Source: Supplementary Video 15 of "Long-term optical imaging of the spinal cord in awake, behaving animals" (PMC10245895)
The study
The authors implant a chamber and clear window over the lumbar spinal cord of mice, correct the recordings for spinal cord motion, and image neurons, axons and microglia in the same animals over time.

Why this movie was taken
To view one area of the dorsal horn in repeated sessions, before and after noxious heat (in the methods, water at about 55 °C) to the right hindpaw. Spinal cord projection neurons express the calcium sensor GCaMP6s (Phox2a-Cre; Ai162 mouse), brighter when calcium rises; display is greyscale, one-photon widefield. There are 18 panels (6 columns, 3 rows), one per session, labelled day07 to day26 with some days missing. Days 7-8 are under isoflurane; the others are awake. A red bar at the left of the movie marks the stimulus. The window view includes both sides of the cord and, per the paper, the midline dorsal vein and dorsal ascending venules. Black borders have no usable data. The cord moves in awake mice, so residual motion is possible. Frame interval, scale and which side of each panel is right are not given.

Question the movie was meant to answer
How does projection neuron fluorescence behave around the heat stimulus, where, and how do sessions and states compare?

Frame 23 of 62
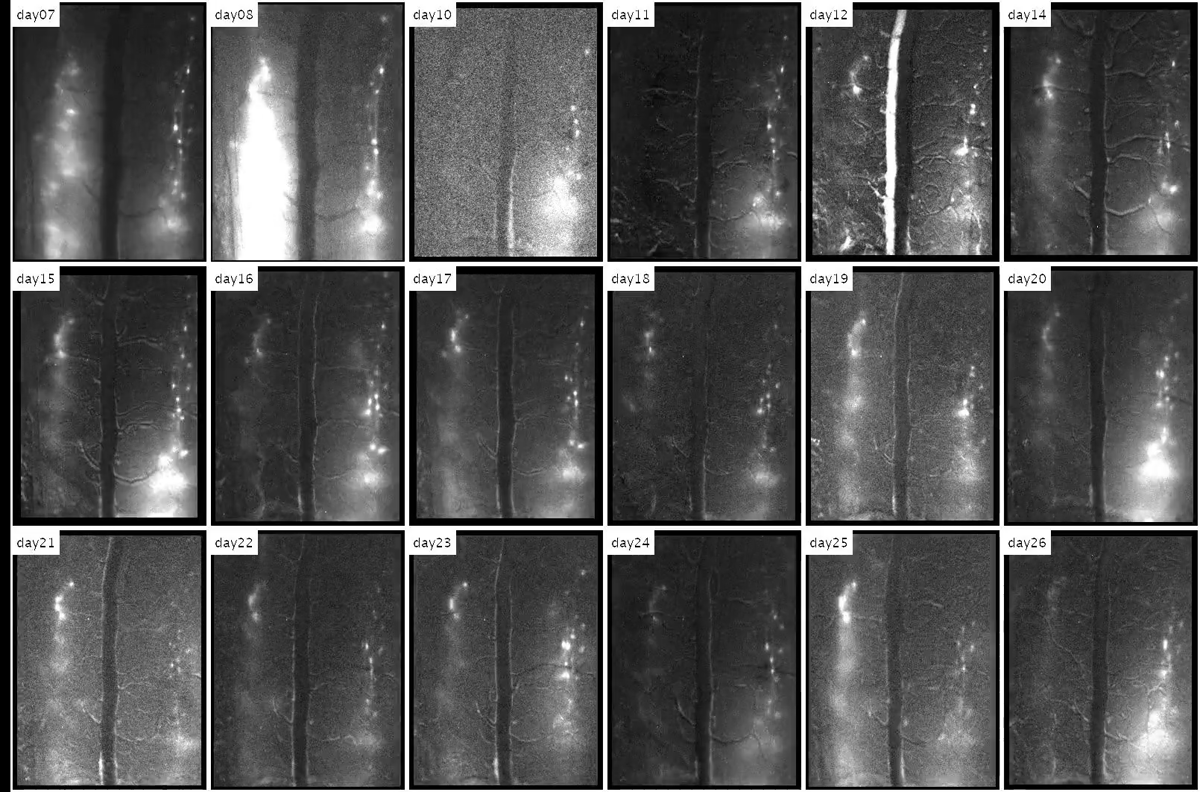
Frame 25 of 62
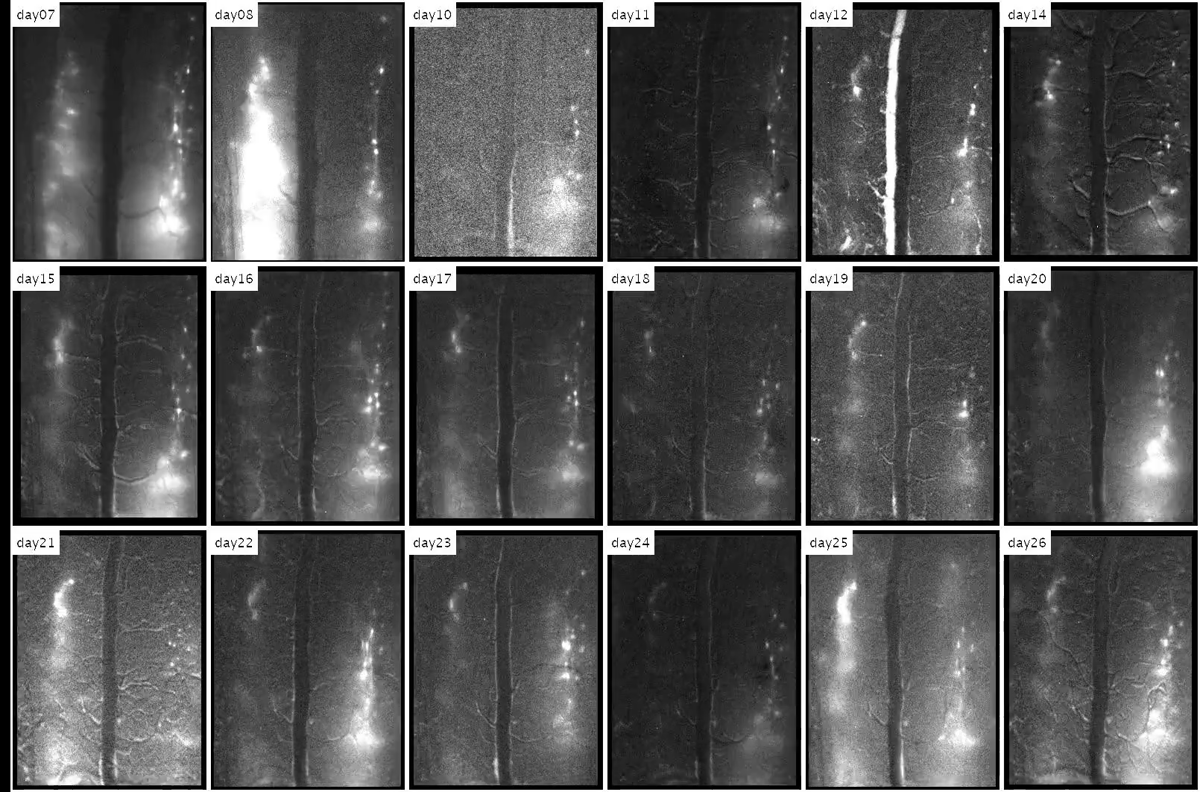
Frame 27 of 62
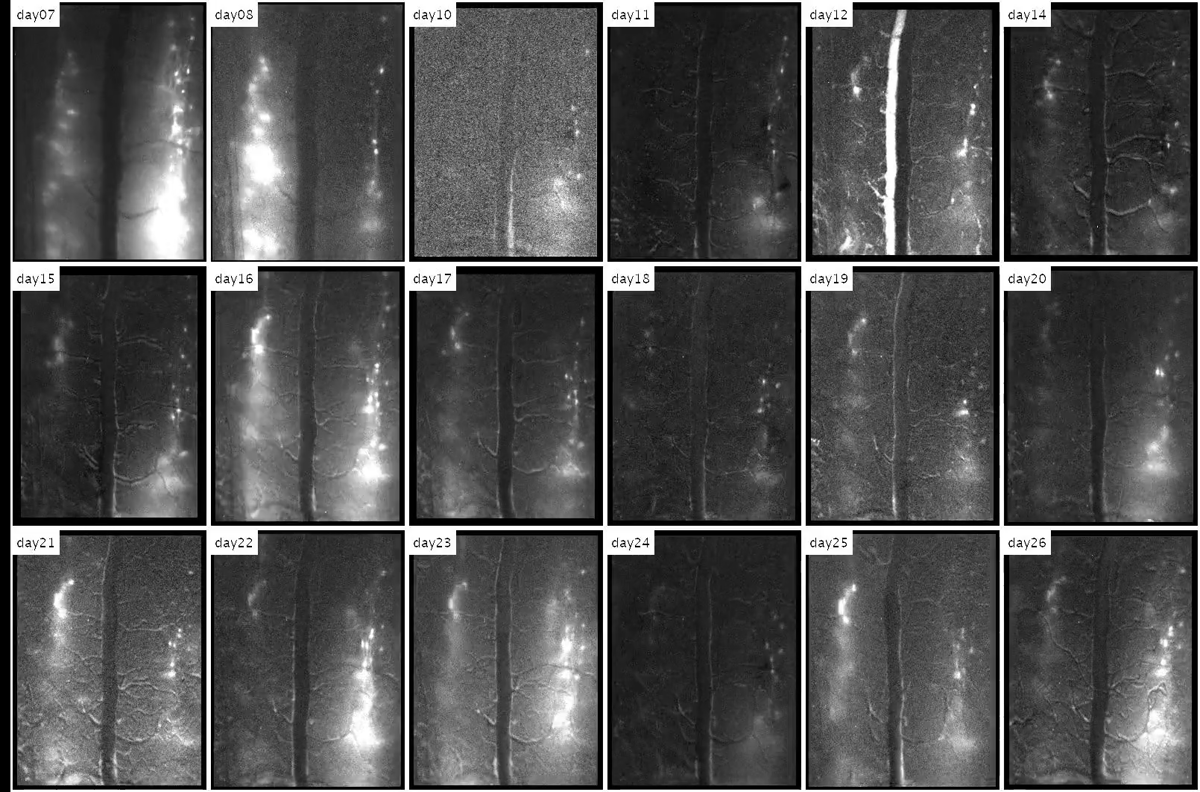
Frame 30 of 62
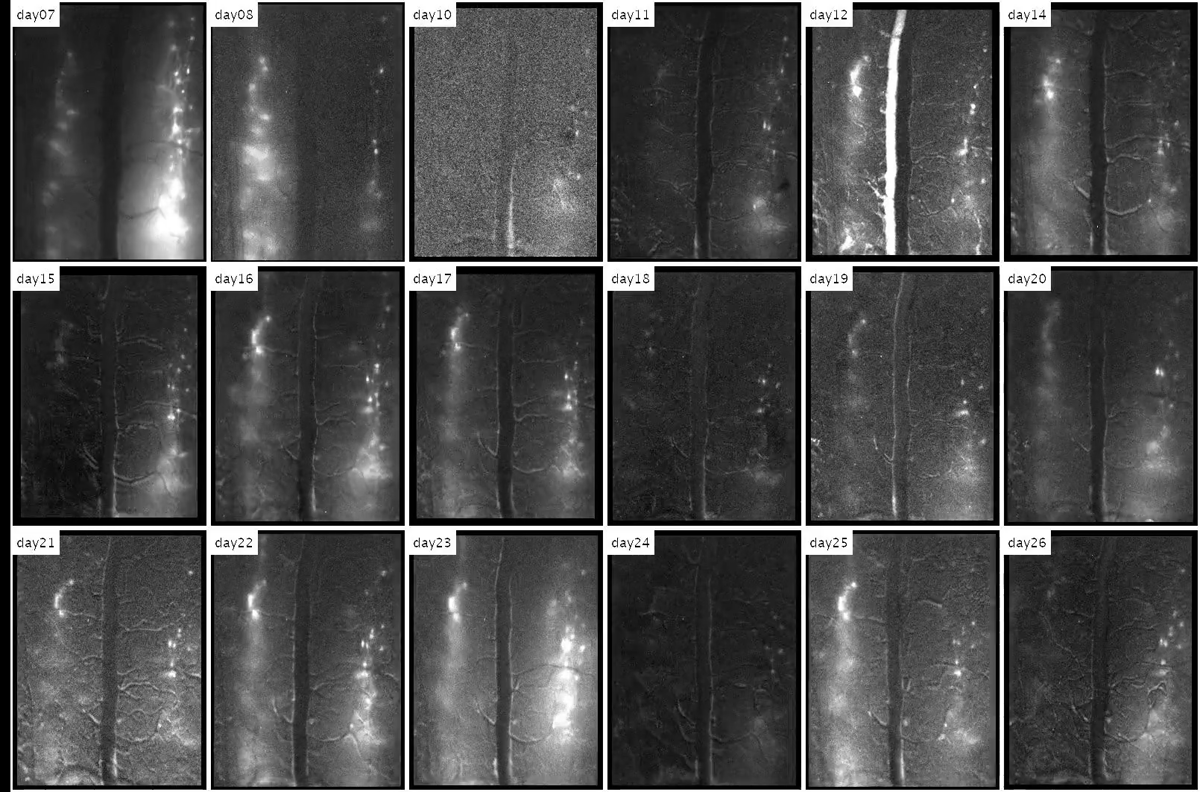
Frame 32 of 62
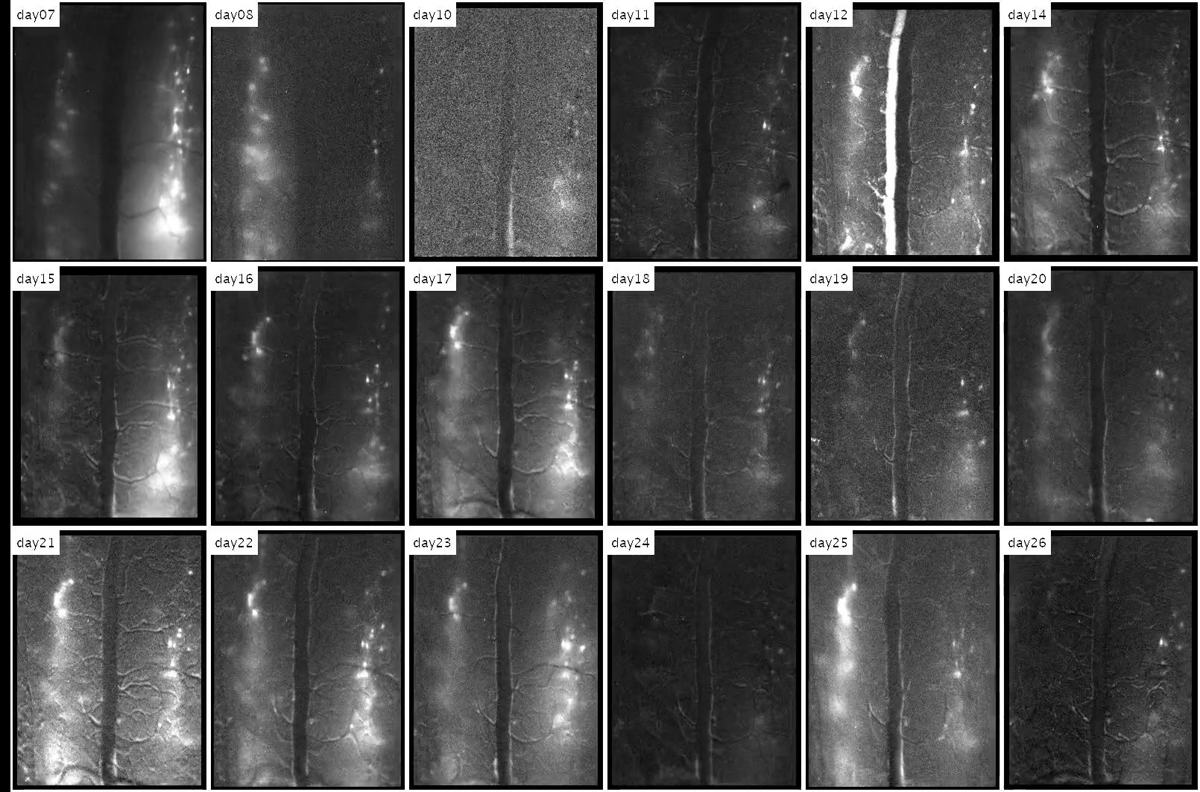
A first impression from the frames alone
Large delayed opposite-side surge after the bar in both anaesthetised sessions, starting in the same frame. Seen: about two frames after the bar ends, the opposite column, dark or only faintly hazy during the heat response, brightens strongly in both isoflurane sessions. It saturates most of the column on day 8 and reveals discrete cells on day 7, while the heated side is fading. The glow stops at the midline, so scatter is unlikely. No awake session shows a comparable event then. The shared start despite heat responses about two frames apart (day 7 near frame 14, day 8 near frame 16) points most simply to an unmarked, timed stimulus to the other paw. Inference: if no such stimulus was given, this would be a delayed crossed or descending activation unmasked by anaesthesia, larger than the awake opposite-side response.

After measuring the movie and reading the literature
Opposite-side surge is most likely the other paw's stimulus
In two of two recordings from an anaesthetised mouse, the unheated side of the spinal cord lights up soon after the marked heat stimulus; this is most likely because the experimenters next stimulated the other paw, as their charts for other anaesthetised sessions show, but no log of these two sessions was available to prove it.

No stimulus log, paw video or verified one-sided trial exists here for days 7 and 8, so what follows about cause is inferred.

The surge itself is real, in 2 of 2 isoflurane sessions of one mouse. The column opposite the heated one changes little while the bar is on. It begins to rise in frame 21, the first frame after the bar, climbs steeply in frame 22 and peaks at frame 23, while the heated column falls. The rise is at least 0.67 (day 7) and 1.33 (day 8, saturated) of the heated side's own response. The vein between them barely brightens and the same fine pattern appears on the left on both days (r = 0.86), so this is not scattered light.

It is not wholly unlike the awake sessions. Awake late bursts are mostly two-sided, but 4 of 15 assessable awake panels have a smaller left rise without a right rise, up to 0.38 of the heat response. The contrast is in size and isolation.

A second stimulus to the other paw fits best. The surge begins in the same frame on both days although the heat responses start two frames apart. On day 7 the heated column then fires again, giving right, left, right. In three other anaesthetised sessions, Extended Data Fig. 10h, j and l mark alternating right and left stimuli: left neurons respond at 6 of 6 left-heat marks and show no clear response at 6 of 6 right-heat marks (by eye). The text reports ipsilateral-only activity and none that was spontaneous.

Several points weaken this. In those charts left heat always follows right heat after a similar delay within two panels, so heat alone does not exclude a delayed crossed response; cold and pinch delays vary, and the left response starts near its own mark. Faint left activity appears at some right air-puff marks. Day 8 lacks the second heated-side response. A delay counted from the bar would be equal on both days.

One labelling point: rotated by 180 degrees, the movie matches Fig. 5i by eye, whose title says left heat, while the movie legend says right hindpaw. Right in the panels should not be assumed to be right in the animal.

The observation is confirmed. The first reader's simplest reading, an unmarked stimulus to the other paw, is likely (about 90%) but unproven. The crossed or descending alternative is unlikely (about 5%). Interest is low.

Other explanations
1. Delayed crossed or descending activation under anaesthesia: about 5%. For: 2 of 2 sessions, neuron-like structures, one-sided; the published heat charts alone do not exclude a fixed-delay response. Against: the delay from heat response to surge differs (8 frames on day 7, 6 on day 8), although a delay counted from the bar would be the same on both days; the rise is abrupt; left rises during the bar are 8% and 1% of the right response; no clear left response at 6 of 6 right-heat marks before the left mark in other sessions.
2. Spontaneous activity or lightening anaesthesia: about 3%. For: panel h shows some unmarked activity. Against: same start frame on two days, one-sided, and the text reports none under anaesthesia.
3. Water or suction tip touching the other paw: a version of the favoured reading and counted in it. Suction is a marked event in panel l and water was removed by vacuum.
4. Scatter, display gain, motion or splicing: under 1%. Against: the vein strip and heated side do not rise with it, no duplicate frames, matching fine pattern across days.

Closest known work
Nearest, opened: PMC10245895 (source), Extended Data Fig. 10h, j, l. Same: isoflurane, Phox2a projection neurons, one column then the other within seconds. Differs: other sessions, both stimuli marked. Left as new: only that an unlabelled second response appears in days 7-8 of this movie.
PMC9440908 (opened, searched for contralateral, bilateral, isoflurane): dorsal horn calcium imaging including projection neurons; no passage on contralateral responses returned.
PMC13211789 (opened): review citing the Nature Methods version of the source; no passage on crossed responses returned. That published version was not available to read.
PMC4853475 and PMC4123881: seen in search results only, not opened. Searches returned no report of a delayed contralateral surge under anaesthesia.

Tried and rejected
Scatter or gain change: rejected by vein strip and heated-side traces. Ghost or mirror of the heated side: r = 0.31 against 0.86 between days. Repeated frames: none in days 7-8. Fixed delay from the heat response: 8 versus 6 frames; a fixed delay from the bar cannot be rejected. A clean awake-versus-anaesthetised split in one-sidedness: not obtained, as 4 of 15 awake panels show smaller one-sided left rises. Matching day-7 spacing (8 then 3 frames) to left heat, right puff, left puff in panel l: suggestive only, read by eye, and day 8 does not fit, so not used. Converting frames to seconds: not possible. Numerical registration of Fig. 5i: figures are not in the sandbox, compared by eye.

